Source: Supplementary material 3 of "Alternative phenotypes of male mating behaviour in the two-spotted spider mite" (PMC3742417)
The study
The authors film adult male Tetranychus urticae near a female in her last moulting stage (the teleiochrysalis, a quiescent stage from which the adult female emerges) and compare how individual males behave before mating. Mate guarding and male-male combat were already known in this species; a fighting posture means extended stylets and the first pair of legs lifted.

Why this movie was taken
It is one of four example films of male behaviour near a teleiochrysalis female. Mites from a laboratory culture are on a leaf. In the described set-up, about 100 adult males and one teleiochrysalis female were put on a 1.5 cm kidney bean leaf piece, an unnaturally male-rich ratio chosen to give many male-male encounters, and filmed through a binocular microscope. Whether this clip used exactly that set-up is not stated. Single colour view, no fluorescent markers or experimental treatment described; colours are natural. No scale bar or clock; playback speed (continuous or time-lapse) is not stated.

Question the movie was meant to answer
How do males near the teleiochrysalis female behave towards her and towards one another?

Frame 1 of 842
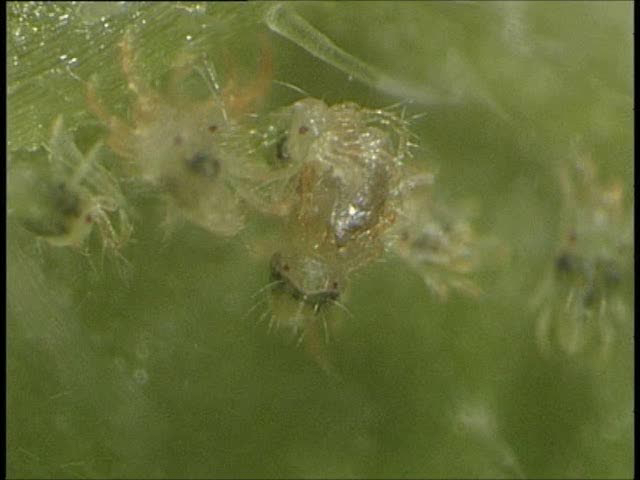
The system is a mating contest among spider mites on a bean leaf. The teleiochrysalis female is immobile while she builds her adult cuticle beneath the old one. In this species, work elsewhere shows that the first mating virtually ensures paternity (PMC5513254). Eggs left unfertilised become haploid sons, so a male gains only through daughters and does best by being present when she emerges. Males are held near such females mainly by her pheromones. Some guard by fighting with raised, spread forelegs and extended stylets; other, often young, males mount without fighting and are attacked less (PMC5513254, PMC7693151). The clip asks how crowded males divide their effort between her and each other.

Competition for position has probably already begun. A wrinkled, silvery body at the centre of the cluster is most likely the female. In this species air fills the gap under the old skin for about the last two hours before the moult, when females draw rivals especially strongly (PMC10391926); glare adds to the sheen. Mites with dark gut contents press around her: one at her upper side, one with paired eyespots below, and a paler one low against her flank, out of focus. A male with orange-tinted legs spread wide stands beside them. Soft focus hides the stylets, and one frame cannot separate guarding from fighting or simple crowding.

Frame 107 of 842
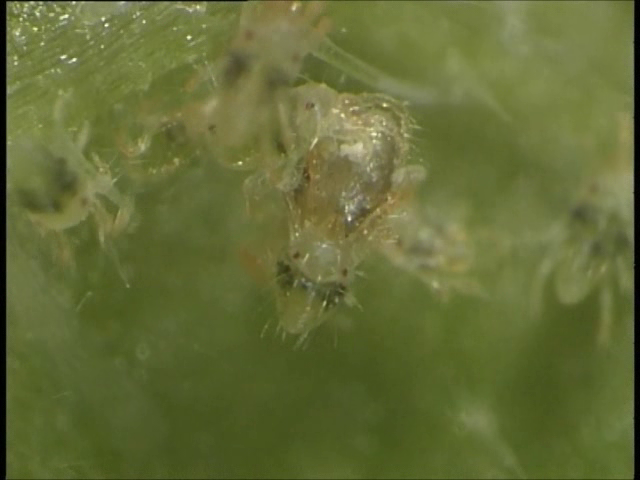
The rival males are dividing between those holding a place at the putative female and those still roving. The orange-legged male, whose tapered hind end supports calling him male, turns and creeps alongside her, nearly pauses, then passes the mite at her upper side with his front end facing past the cluster. He blurs as he goes, so he is probably walking higher, partly over the legs or silk around them. Nothing resolvable shows him stopping to grapple; he may be searching by touch or skirting an occupied site. Another mite's eyespot and curled legs come into view just behind him, either following or previously hidden beneath.

The mites above and below her keep contact throughout, which fits guarding, in which remaining against her secures access at emergence. Orange leg tips shift beside the lower mite, but their owner is unclear. She shows no visible splitting of the old cuticle, and the lower eyespots could still be her own rather than a guard's.

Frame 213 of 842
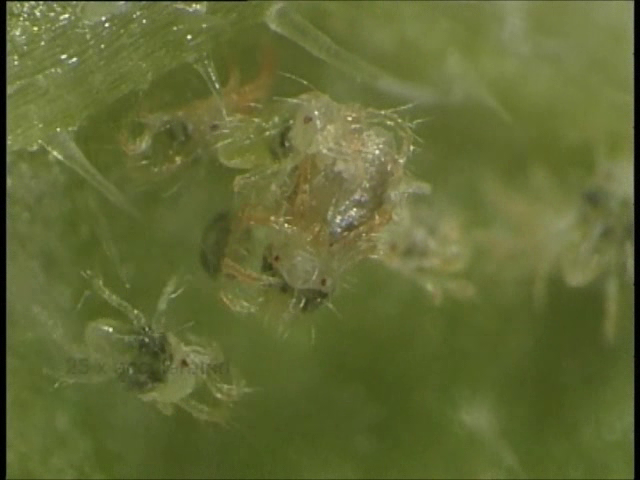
A second challenge is building at the female as the first rover leaves. That male walks off past her upper end and is gone by the end, while the mite there keeps its front over her. The orange leg tips noted earlier now prove to belong to another mite, probably a male: he comes into focus beside the lower mite, dark-bodied, with forelegs reaching around its flank. He is probably probing by touch for her or the occupant. Contact like this can precede combat, but no extended stylets are resolved, so a fight is not established.

The lower mite shifts sideways against the silvery body while keeping its front on it, which favours a separate guard over the female's own eyespots. She shows no clear splitting.

A dark mite that had been creeping down the nearby leaf suddenly strides onward in the last few frames, just as a faint caption, "25 x accelerated", fades in. The challenger and the cluster run on unbroken, while the share of the scene in motion rises from about 2 to 15 per cent. The leap is therefore the same mite walking under faster playback, not a sprint.

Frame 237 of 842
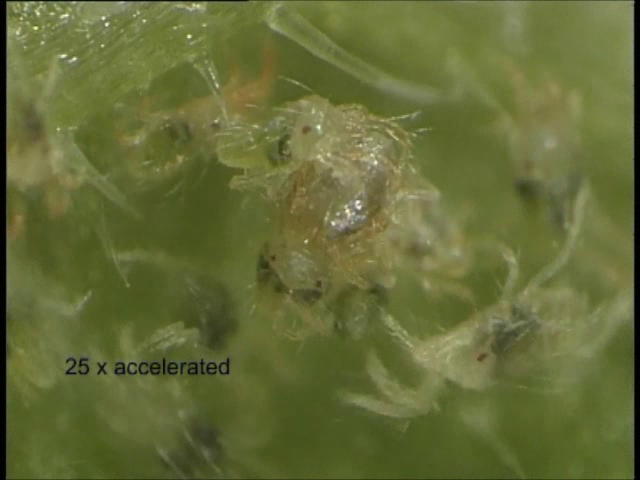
The challenger tries to pass straight over the lower occupant, and the occupant is still in place afterward. He first reaches across the female's lower end, his orange-tinted forelegs lying along her beside the occupant's front. He then climbs on, so that his dark body briefly covers the occupant's front, and comes down on its other side facing away from the cluster. There he turns and stays close, with his pale legs still touching or arching around the occupant. The steps follow closely enough that this is almost certainly one male testing the site from both sides. He could be searching by touch or trying to dislodge a rival; lifted forelegs with extended stylets are not resolved.

The lower mite shifts only slightly and keeps its front on the female, as expected of a mite holding its place by grip rather than by chasing. The "25 x accelerated" caption matters for all of them: stillness lasts far longer than it looks, and the rovers' darting is mostly ordinary walking sped up.

Other mites walk by on the leaf, and a pale, long-legged one now strides in with its front toward the cluster, perhaps drawn by the female's cues or just wandering. She shows no clear splitting.

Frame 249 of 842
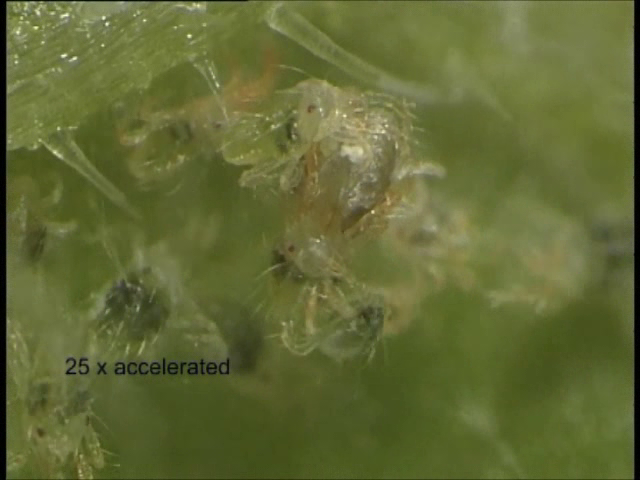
The contest is tightening at the lower end of the putative female, where a rival now engages the occupant instead of just passing. The dark mite that had settled there comes into view just after the pale one leaves. It stays in contact and swings its body round, first end-on with its front toward the cluster, then lying crosswise below the occupant. The lower mite turns slightly and reaches orange-tinted legs down onto or across it. This is probably mutual leg contact between a guard and a challenger, and could be early grappling, but a probing male squeezing in would look similar. Stylets remain unresolved.

The pale, long-legged mite was not approaching to stay, as I had suggested: it strides beneath the cluster, its legs passing close to the lower mite, and walks away. Passing within reach is evidently not enough to hold every mite.

The upper mite keeps its place throughout, so the disturbance stays local. The female shows no clear splitting.

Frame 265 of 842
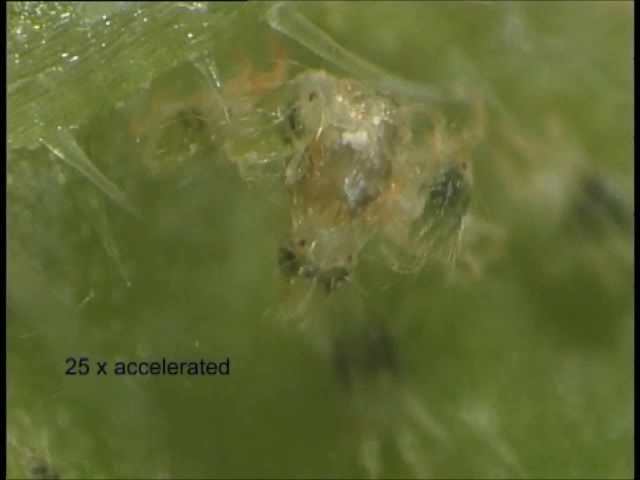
The lower mite keeps its place while the challenger gives way, so the occupant has won this bout or simply outlasted a probing rival. The dark challenger first tucks in tight beneath the occupant, then sits farther out with legs still bridging the gap, and finally turns its eyespot end away. A dark mite with orange-tinted forelegs then stands along the putative female's flank, its front directed past her rather than onto her. It is probably the same male, redirected from an occupied end to search elsewhere around her, though out-of-focus mites were already crowding that flank and a swap is possible.

The separation, with the challenger's turn-away, could be the result of shoving or leg-fencing, but no lifted forelegs with extended stylets are resolved, so I would not yet call it a fight. The occupant now lies square to her, both eyespots showing, and the upper mite has not joined in. She shows no clear splitting.

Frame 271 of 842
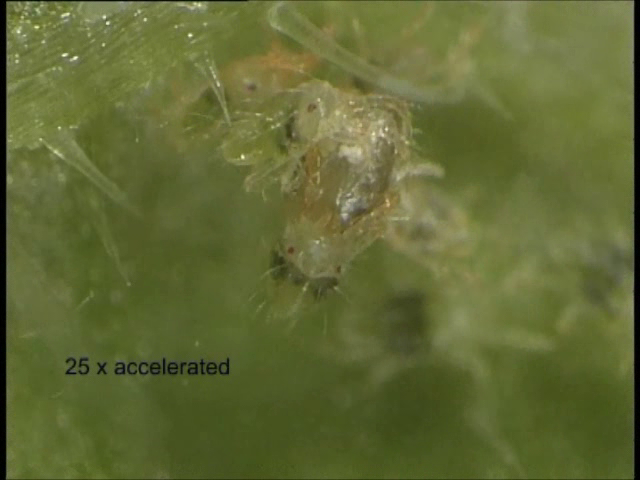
The roving male gives up the female's flank and leaves, while the mites already touching her stay put. The dark mite beside her swings its front outward and walks off across the leaf, with no visible pursuit, so leaving looks like renewed searching rather than a rout.

With him gone, the paler mite low against that same flank is in plain view again. It has sat there since the first frame, blurred because it lies deeper than the others, so it is a third mite in lasting contact with her and not the earlier challenger. He reached or stood partly over it and it did not shift away. If it is a male, she has three attendants, though soft focus leaves its sex and grip uncertain.

The lower occupant shifts slightly outward but keeps its front on her, and the upper one holds. New pressure is building at that upper end: an orange-legged mite shows an eyespot close to the upper occupant, and another arrives behind the leaf hair. No stylet display is resolved, and she shows no clear splitting.

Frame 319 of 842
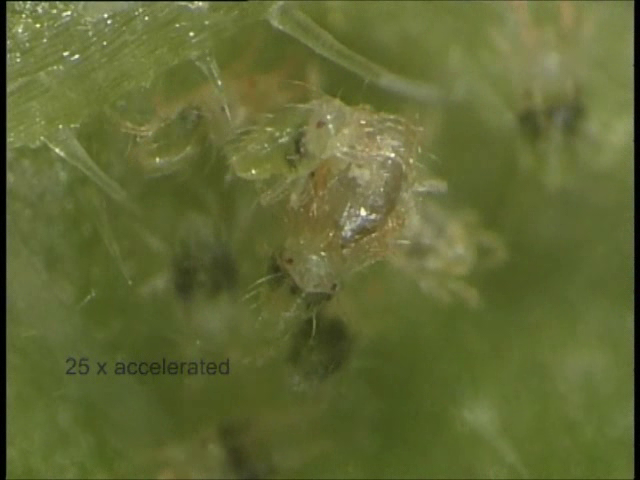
The established occupants keep hold of the putative female while the rovers turn over around them, so occupancy seems to depend on persistence more than on frequent fights. A dark mite with orange-tinted legs comes close to her upper flank, then swings its front outward and moves off. Finding that flank crowded probably sends it searching again.

A darker, rounder mite walks in from the leaf and stops just below the lower occupant, perhaps drawn by the same cues. Its sex is uncertain and no grapple is visible. Near the upper occupant, a mite with curled legs comes into clearer view, so pressure persists there.

The flank mite also stays. Its visible legs trail away from her, which would fit hind legs of a mite pressing its front in, but blur leaves that open. The whole cluster shifts back and forth against the fixed leaf hairs, suggesting that jostling mites move her and her attendants together. She shows no clear splitting.

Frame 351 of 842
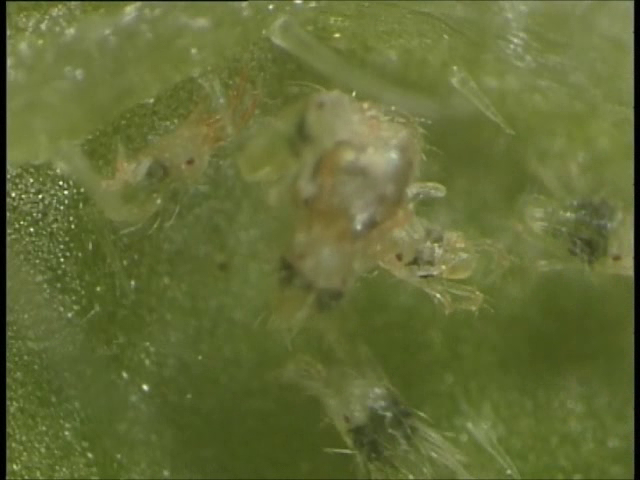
The putative female is probably attended by mites at more than one level, while rovers keep sampling the edges. As the focus drops to the leaf, the flank mite shows its eyespot and front against her lower flank, so the legs pointing away are its hind legs. This strengthens its case as a third attendant, wedged low beneath the upper and lower occupants. The mite near the upper occupant likewise holds still, its orange-tinted forelegs directed toward the cluster, perhaps as a waiting male, though its sex is unproven.

The dark mite below the lower occupant only paused: it leaves, probably passing the flank mite. An orange-legged mite later appears by her upper flank facing outward, then goes. Another now stands beneath the cluster, apparently facing it. None displaces an attendant, and no stylet display is resolved. The caption has faded, but rovers still cross in a few frames, so the footage is probably still accelerated. Her cuticle is too soft-focused now to judge small splits.

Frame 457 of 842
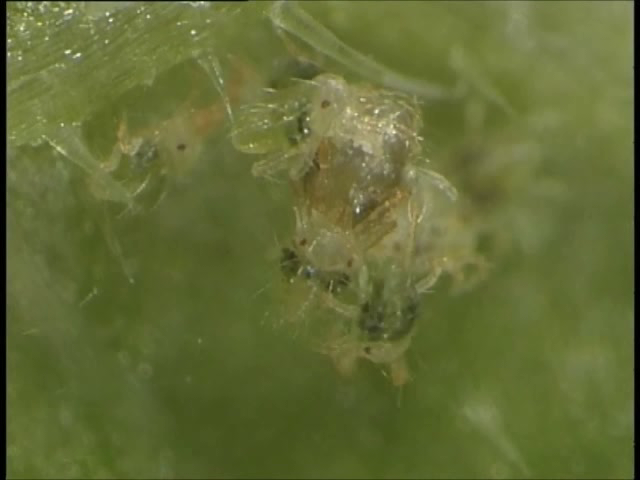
The rovers are now walking over the putative female and her attendants as well as around them, yet none takes a place. A dark mite first stands across her flank with its orange-tinted legs directed outward. A similar one then passes over the flank attendant and pauses below the lower occupant with curled forelegs, before others come and go at that flank.

Next, what is probably one dark male makes almost a full lap of her. He climbs from the flank onto the lower occupant and covers its front, goes up her opposite side, crosses her upper half beside the upper occupant, and steps off by the leaf hair. He then comes down past the flank attendant and ends just beyond the lower occupant, eyespot and forelegs pointing away. Such a lap, touching every occupied site, is what contact searching for a free place would look like; displacing one particular rival would more likely keep him at one spot. Contacts are brief, with no resolvable stylets.

The upper, lower and flank attendants keep their places, as does the waiting mite nearby. The lower occupant's orange forelegs seem to rest on the female, which strengthens the case for guarding. With focus back on her, her cuticle still shows no clear split, so there is probably not yet an adult to mate with.

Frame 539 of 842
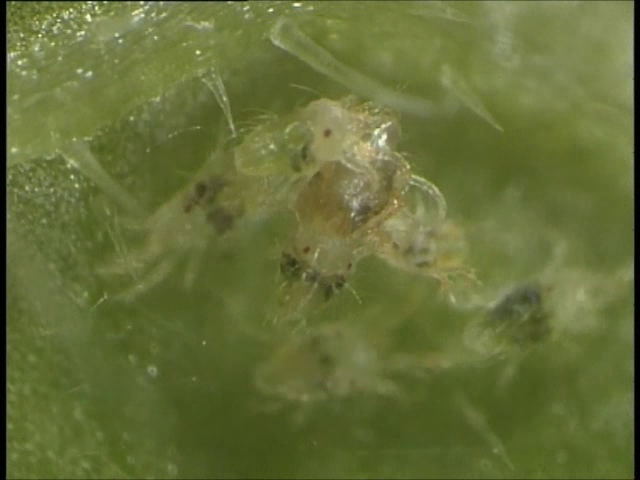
Rovers again search the putative female site by site, and again fail to displace any attendant. The male that had just lapped her first curls around the lower occupant and walks up past the flank attendant. A dark, pale-legged mite, whose tapered hind end suggests a male, then comes in from the leaf below and faces the lower occupant with its legs around that mite's flank. A similar mite, probably the same one, climbs over the flank attendant, moves up her side to her upper end with its front over her, and turns back to reach its long forelegs down over the flank attendant. This is probably touch-guided testing of each gap, though attempted displacement would look similar. By the end it is off her, and a dark mite nearby faces away.

The upper, lower and flank mites all remain, even though the rover partly covered the flank mite, so they tolerate or resist contact without a visible stylet display. The supposed waiting male is gone, but the mites on the leaf change places abruptly at that moment, so the recording probably skips and his departure was not filmed. He had held one station since early in the clip. The female shows no clear splitting, so the reward for staying has probably not yet arrived.

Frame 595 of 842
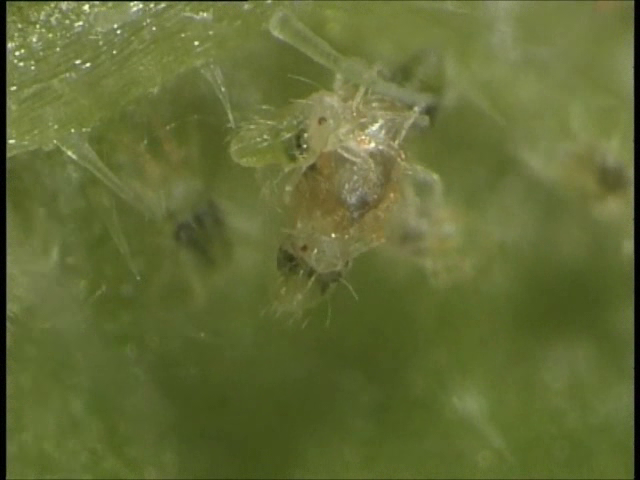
The challenge shifts from the putative female's flank to her upper end, where a rover now stays instead of just passing. A dark-bodied mite first climbs over the flank attendant with its front toward her. A similar dark mite, probably the same one, then appears at her upper free side beside the leaf hair and swings round. Its tapered hind end, now pointing away from her, suggests a male pressing his front toward her and the upper occupant. Pale legs cross at that end, but their owners cannot be separated. He may be touch-testing for a gap or trying to displace the guard; no extended stylets are resolved, so a fight remains unproven.

The flank attendant reappears in place after being covered, which supports passive persistence as enough to outlast a climber. The upper and lower occupants also keep contact, while other mites pass without joining. The female shows no clear splitting.

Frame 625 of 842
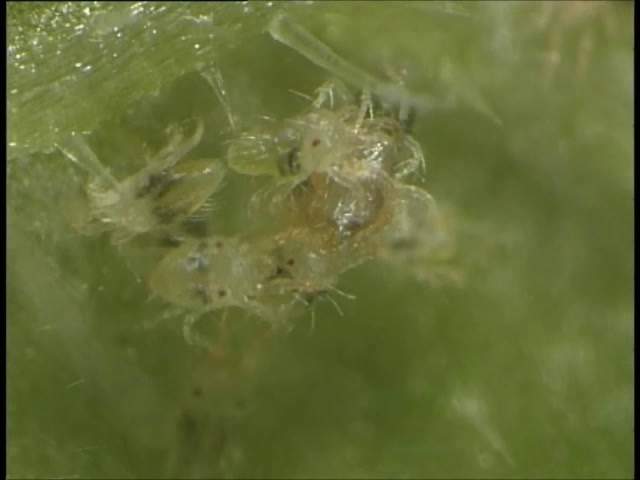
The contest returns to the putative female's lower end, where a newcomer makes direct contact with the occupant. A pale mite, probably a male, walks in from the leaf and meets the dark, orange-legged mite sitting there. It pauses and pivots with its forelegs over or beside that mite, then turns away and closes quickly on the lower occupant. Its front and orange-tinted forelegs now overlap that occupant and reach toward the female. Brief touch probably told it that the first mite was no mate, while the female's cues drew it on. It could be attacking or merely probing for a gap, since no extended stylets are resolved.

Another mite emerges by the upper occupant's hind end and walks away from the cluster, while a third approaches from below, legs toward the newcomer. The upper and flank attendants stay, and legs and a dark body persist at her upper end, so that challenger is probably still there. The lower occupant is partly covered but not displaced. She shows no clear splitting.

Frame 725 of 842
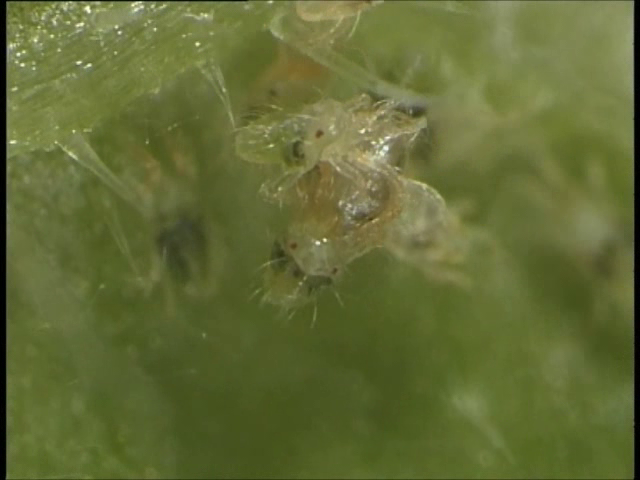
The newcomer probes rather than takes over: touch-guided searching carries him over the putative female and off again, while the attendants keep their places. A pale mite, almost certainly the one last seen overlapping the lower occupant, climbs across that occupant and onto her, and lies there with his front over the upper occupant. His tapered hind end supports calling him male. He swivels, walks off her free side with his front outward, turns on the leaf and is gone by the end. This weakens the attack reading I offered last time, and no extended stylets are resolved.

The mite at her upper end by the leaf hair now looks like a settled fourth attendant. Its pale bent legs and part of its dark body stay there while the pale male lies on her and while another mite walks down past them, front outward, and leaves. Focus and the hair hide its front, so guarding is only probable. Several dark mites pass below without joining, and the lower occupant re-emerges with its front still against her, so being climbed over was not enough to dislodge it.

A dark mite holds still on the nearby leaf even as the rover passes over or beside it, so immobility alone does not mean guarding. The female shows no clear splitting.

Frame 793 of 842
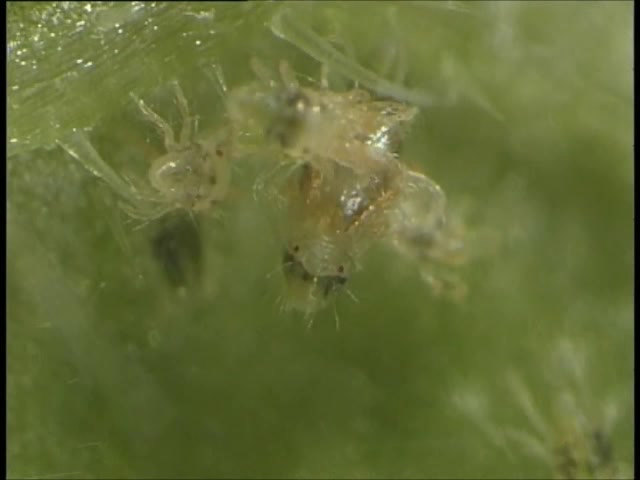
Guards and searchers remain split, and the upper occupant now draws attention from two sides. A pale mite with orange-tinted forelegs, probably a male, walks in from the leaf, turns its front toward the cluster and then lingers beside the still dark mite. Its forelegs reach into the gap near the upper occupant's legs without a clear grapple. Stopping just short suggests it is sampling the female's cues or assessing an occupied site, though simple resting is possible.

Late in the interval a second mite, too high to be in focus, climbs over the upper occupant and hides its eyespot. This looks like another contact search, but whether it displaces the guard cannot yet be judged. Before that, an orange mite behind the upper occupant had left without joining.

The lower and flank attendants hold on, so the disturbance stays local. No extended stylets are resolved, and the female shows no clear splitting, so there is still probably nothing to gain except position.

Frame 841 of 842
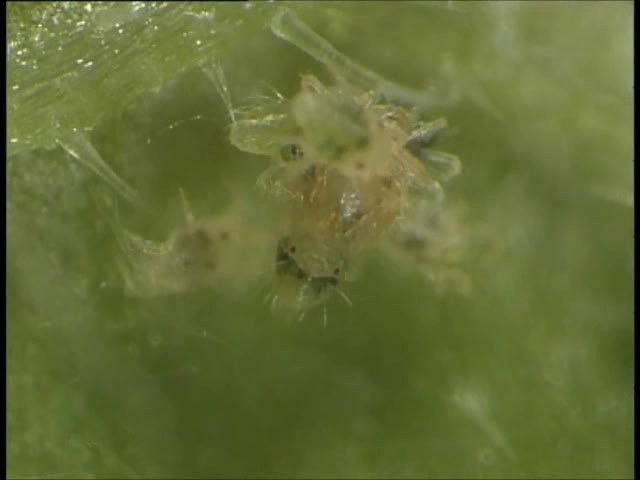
The upper occupant outlasts one climber only to be mounted by another, so the clip ends with its place contested rather than taken. The first climber soon leaves and the occupant's eyespot reappears, answering last note's question: it was not displaced. An orange-legged mite, probably a male, then walks in, extends its forelegs over the occupant and climbs on with its front toward the putative female. The occupant's hind body still shows beneath. This could be contact searching or attempted displacement, since no extended stylets are resolved.

The pale mite pivots over the still dark one and ends out of focus, apparently facing the cluster again, so it was probably searching rather than resting. The dark mite's spot is vacated; a dark body near the upper occupant may be that animal.

The lower and flank attendants hold on. With no clear splitting, the clip shows attendance persisting amid repeated challenges, but neither emergence nor mating.

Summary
The system is competition for first mating, which elsewhere virtually ensures paternity in this species (PMC5513254). The putative teleiochrysalis female stays immobile with a silvery cuticle, a state that elsewhere marks about the last two hours before the moult (PMC10391926). Some mites hold her and others search. Upper, lower and low flank mites are in contact from frame 1, though the flank mite's front against her is clear only around 339–351. A fourth settles at her upper end by about 577–595 and probably stays. Playback speeds up at about 211, with the "25 x accelerated" caption shown until about 327. Motion stays well above its opening level to the end, so the rest is probably also accelerated, and attendance outlasts its on-screen time many times over. A likely break lies at 475–477.

Rovers test this arrangement repeatedly. One climbs over the lower occupant (225–231), keeps leg contact with it to about 261 and leaves. Another, probably a single male, makes almost a full lap over her and her attendants (413–457). Others probe from site to site (487–535), press at her upper end (565–595) and lie across her (625–673). The upper occupant is mounted by one climber that leaves, then by another still there at 841. Mites at the three original positions persist, though crowding and changing focus prevent continuous identification. No cuticle splitting, emergence or mating is visible.

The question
The movie answers partly. Towards the female, probable males show two behaviours: sustained contact consistent with guarding (1, 249, 351, 595, 841), and roving with contact searches (413–457, 487–535, 625–673). Towards one another, they touch, climb over and press against occupants, most clearly at 225–261, 413–457 and 841. No occupant is seen to be displaced, although the last challenge is unfinished.

Fighting is not established, because lifted forelegs with extended stylets cannot be resolved. Brief or hidden combat is therefore not excluded. Lasting contact without a visible response would fit the non-fighting, sneaking males known in this species, which hold females and are attacked less (PMC5513254, PMC7693151). It would also fit fighters whose display is hidden, and the clip cannot assign a tactic to any mite. Sex is mostly inferred from tapered hind ends, and whether a male keeps one tactic or switches is not shown.

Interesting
1. Three and later probably four mites share one female at different positions and heights. Guarding may divide into places of unequal value, or crowding may simply pack them together. Shared attendance is fairly certain; unequal value is a guess. Marked males could be followed to emergence at several densities, with paternity typed by genetic markers.

2. Attendants stay put when climbed over (227, 433, 633). They may be sneakers that give no reply, passive grip may be a cheap defence for any male, or climbers may be searching rather than challenging. I am fairly confident of the persistence, but not of its cause. Touching each attendant with another male and scoring raised forelegs, as later studies did, would separate sneakers from fighters; side-view, high-speed filming could reveal grip and stylets.

3. Mites keep gathering around a silvery female that has not yet split. Work elsewhere reports that females in this phase are especially attractive to rivals (PMC10391926), so the crowding may reflect her nearness to the moult, the unnatural density, or attraction to the attendants themselves. Which applies here is a guess. Arrivals could be compared at silvery and younger females, solvent-washed females and extract-coated dummies, with and without guards.

